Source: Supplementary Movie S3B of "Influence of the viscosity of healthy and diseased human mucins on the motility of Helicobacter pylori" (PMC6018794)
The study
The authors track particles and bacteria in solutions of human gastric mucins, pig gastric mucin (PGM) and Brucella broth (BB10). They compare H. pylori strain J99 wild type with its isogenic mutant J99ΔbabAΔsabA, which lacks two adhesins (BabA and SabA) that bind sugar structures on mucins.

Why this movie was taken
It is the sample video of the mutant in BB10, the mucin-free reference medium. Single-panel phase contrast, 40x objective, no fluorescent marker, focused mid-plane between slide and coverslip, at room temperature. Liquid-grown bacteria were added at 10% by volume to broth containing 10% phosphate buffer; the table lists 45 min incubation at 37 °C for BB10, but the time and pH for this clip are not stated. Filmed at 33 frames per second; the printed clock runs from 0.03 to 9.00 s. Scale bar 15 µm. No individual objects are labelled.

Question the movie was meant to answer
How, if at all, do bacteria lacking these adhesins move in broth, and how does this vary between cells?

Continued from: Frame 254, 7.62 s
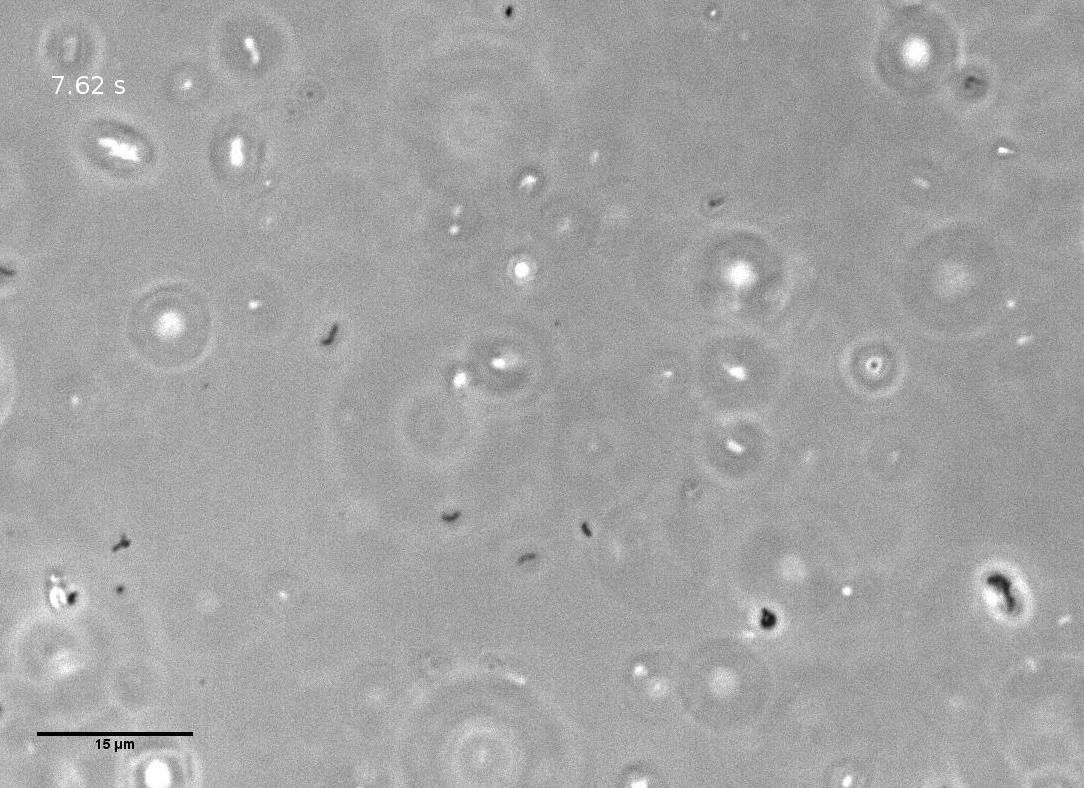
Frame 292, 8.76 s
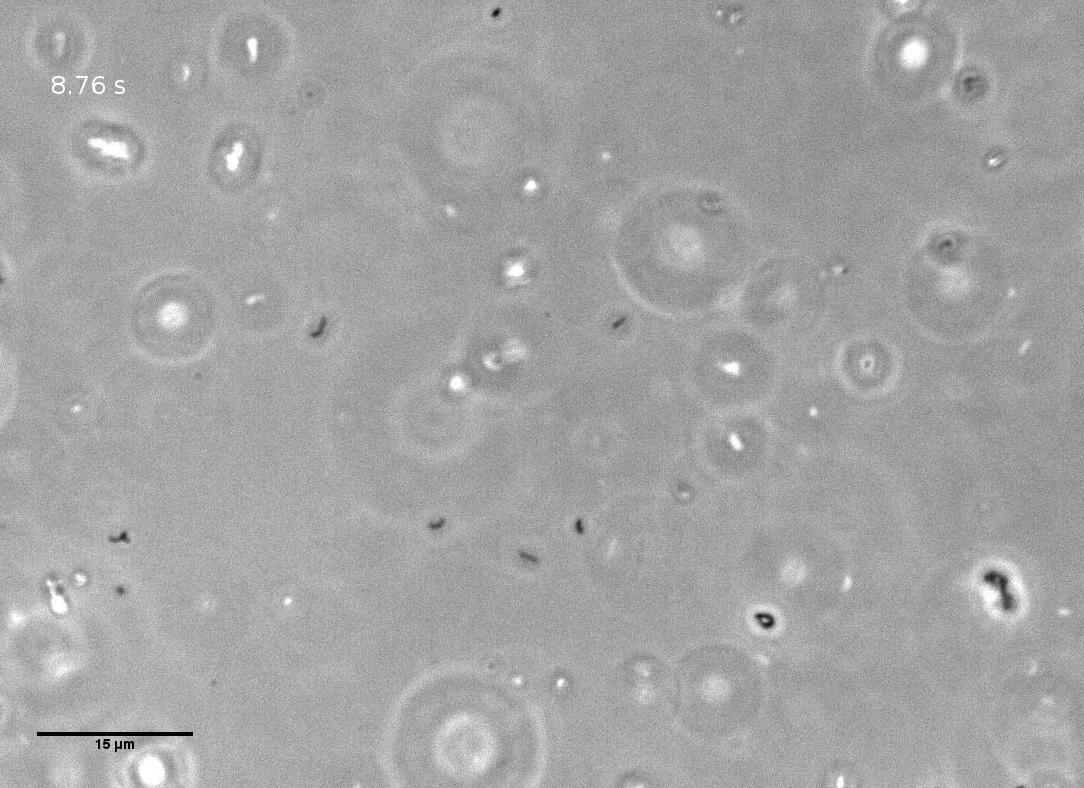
The adhesin mutants' motors sustain another round of runs, and the cell that reversed at 7.32 s reverses again. After its first turn it heads back behind the small dark body and leaves it at about 18 µm/s, turns almost straight round at 8.01 s, and returns at about 14, slowing to about 8. Its projected speeds of about 11, 18 and then 14 are roughly what alternating slow and fast modes would give. A new swimmer from the centre of the field covers about 14 µm at roughly 13 µm/s, passing through focus between two bright stationary cells without being held. A dark cell entering from the right edge runs nearly straight at about 15 µm/s, becomes ringed and crosses a deep cell's halo, while the earlier right-of-centre swimmer fades left of the clump at about 9.

The multi-armed group advances at about 5 µm/s and blurs further, moving off both stationary pale cells its halo had covered, so neither encounter ended in capture. A dark rod also emerges from beneath its image and swims down and leftward at about 15 µm/s. It may be a single cell crossing at another depth, or a detaching member; it first shows clearly some 3 µm from the group's centre, and the group keeps its pace. Non-swimmers mostly drift by a micrometre or less.

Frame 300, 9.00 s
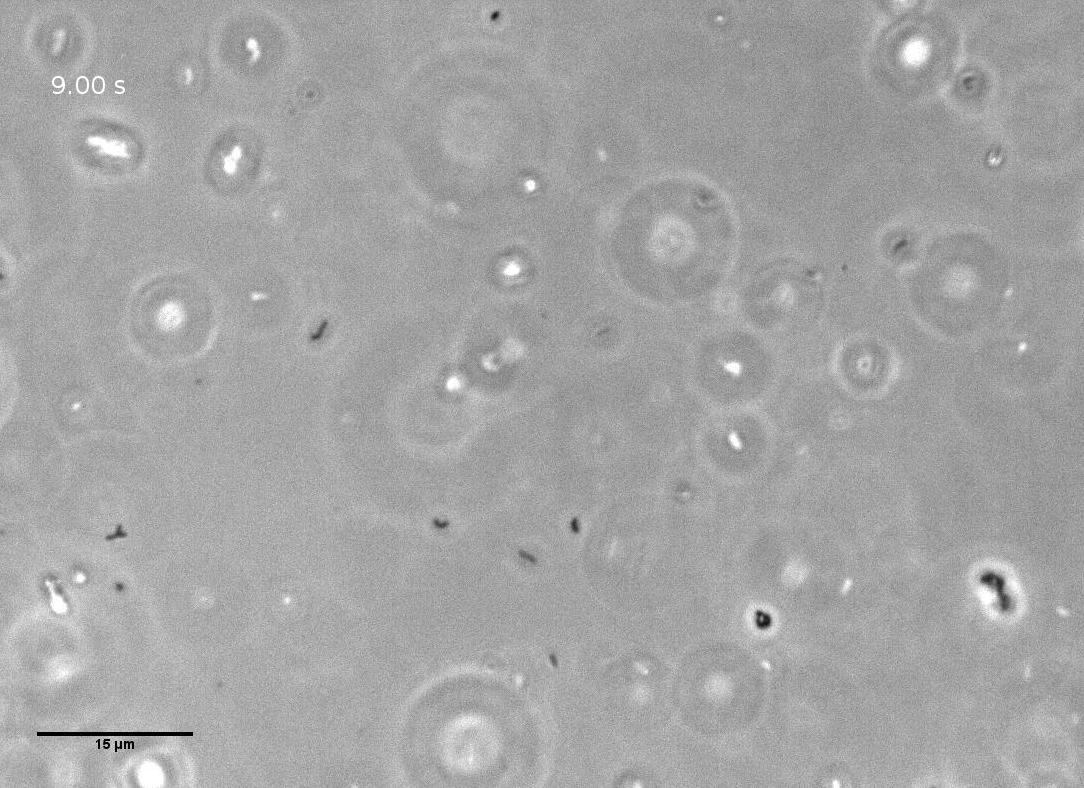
The adhesin mutants end the clip as they began, with flagellar motors driving some cells on separate courses while most cells only jiggle. The ringed cell from the right edge leaves a stationary neighbour's halo at about 19 µm/s without being held. The swimmer that passed between the two bright cells continues at roughly 11 and fades from focus, while a bright cell near the bottom moves up at about 10 and becomes a dark rod as it enters focus. The fast cell that emerged above the centre leaves at the top edge; it probably crossed the whole field since 4.9 s, some 90 µm in 4 s without turning back.

The rod that emerged from the multi-armed group continues down and leftward at about 12 µm/s, then fades and almost stops advancing for the last 0.1-0.2 s. It could be diving or pausing, so this is not a clear reversal. The group itself still makes about 5 µm/s. The dark three-armed body only turns.

Across the clip, cells without BabA and SabA swim in broth, and some switch their motors: two cells reversed twice, and a third reversed once and then stopped. Cells vary widely, from non-swimmers to above 20 µm/s, probably through flagellar output, motor direction, body shape and tilt.

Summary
H. pylori* swims by rotating a polar tuft of flagella while its body counter-rotates. BabA and SabA are mucin adhesins outside that motor, and broth supplies no gastric mucin for them to bind. By 0.60 s the mutants had split into self-propelled cells and cells that only jiggled or turned. Swimmers took independent, mostly straight courses through depth, at about 6-25 µm/s in projection. Some ran for seconds: the slender rod 44 µm from the start to 3.2 s, a cell from the right edge 49 µm from 1.3 s, and probably one deep cell some 90 µm from 4.9 to 8.9 s. Others switched: one cell reversed at 0.87 s and turned again near 2.1 s, one reversed at 3.48 s and stopped by 3.8 s, and one reversed at 7.32 and 8.01 s. Body axes rocked along steady paths, the slender rod's from frame to frame; this is consistent with counter-rotation, about 15 ± 12 turns per second in broth in other work (PMC10058440), too fast to time here. A multi-armed body travelled at about 6 µm/s from 3.12 s to the end; a rod emerging from its image by 8.76 s may have crossed or detached. Swimmers passed other cells without visible capture. Non-swimmers drifted only about 3-5 µm in 9 s, so flow does not explain the runs.

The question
The movie largely answers it. Cells lacking both adhesins swim in broth: 0.60-1.14 s shows opposite courses beside stationary cells, and 2.79, 6.69 and 7.44 s show sustained runs. They can also reverse. Variation is clear: most visible cells do not travel, while swimmers range from about 6 to above 20 µm/s, from runs of seconds to turns within about a second, and from moving to stopped. Cells leave focus, so speeds are minima, and reversal rates and the motile fraction remain uncertain. In the companion wild-type clip in the same broth, directed tracks have a similar median speed, about 12 µm/s. One clip of each, counting only moving cells, cannot exclude a difference in speed or in the fraction that swims.

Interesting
1. The multi-armed body moves some 36 µm almost straight from 3.12 to 9.00 s, after subtracting drift. It may be attached or undivided cells driven by one or a few members. In other work, clumping in liquid needs AlpA and AlpB, not BabA or SabA (PMC13393416). I am confident that it swims, less so that it is several cells. Membrane and flagellar labels, with longer 3D tracking, would show its members and whether any detach.

2. The reversing cells change speed at their turns, about 20 to 12 µm/s at 0.87 s, 8 to 17-19 near 2.1 s, and 11 to 18 at 7.32 s. Other work finds *H. pylori* about 1.5 times faster when its flagella push than when they pull (PMC7834020), so these may be switches between pushing and pulling. The reversals are clear, the mode is inferred, and depth could distort the speeds. Labelled flagella in wild type and mutant, with a chemotaxis mutant as control, would test it.

3. Similar curved rods swim or stay put (6.69 s), and a swimmer stopped near 3.8 s, so shape alone does not predict motility and some non-swimmers may be paused. Others may have lost flagella or be dead. The difference is clear, the cause unknown. Flagellar and viability stains on tracked cells, and changes of pH or energy supply, would separate these causes.

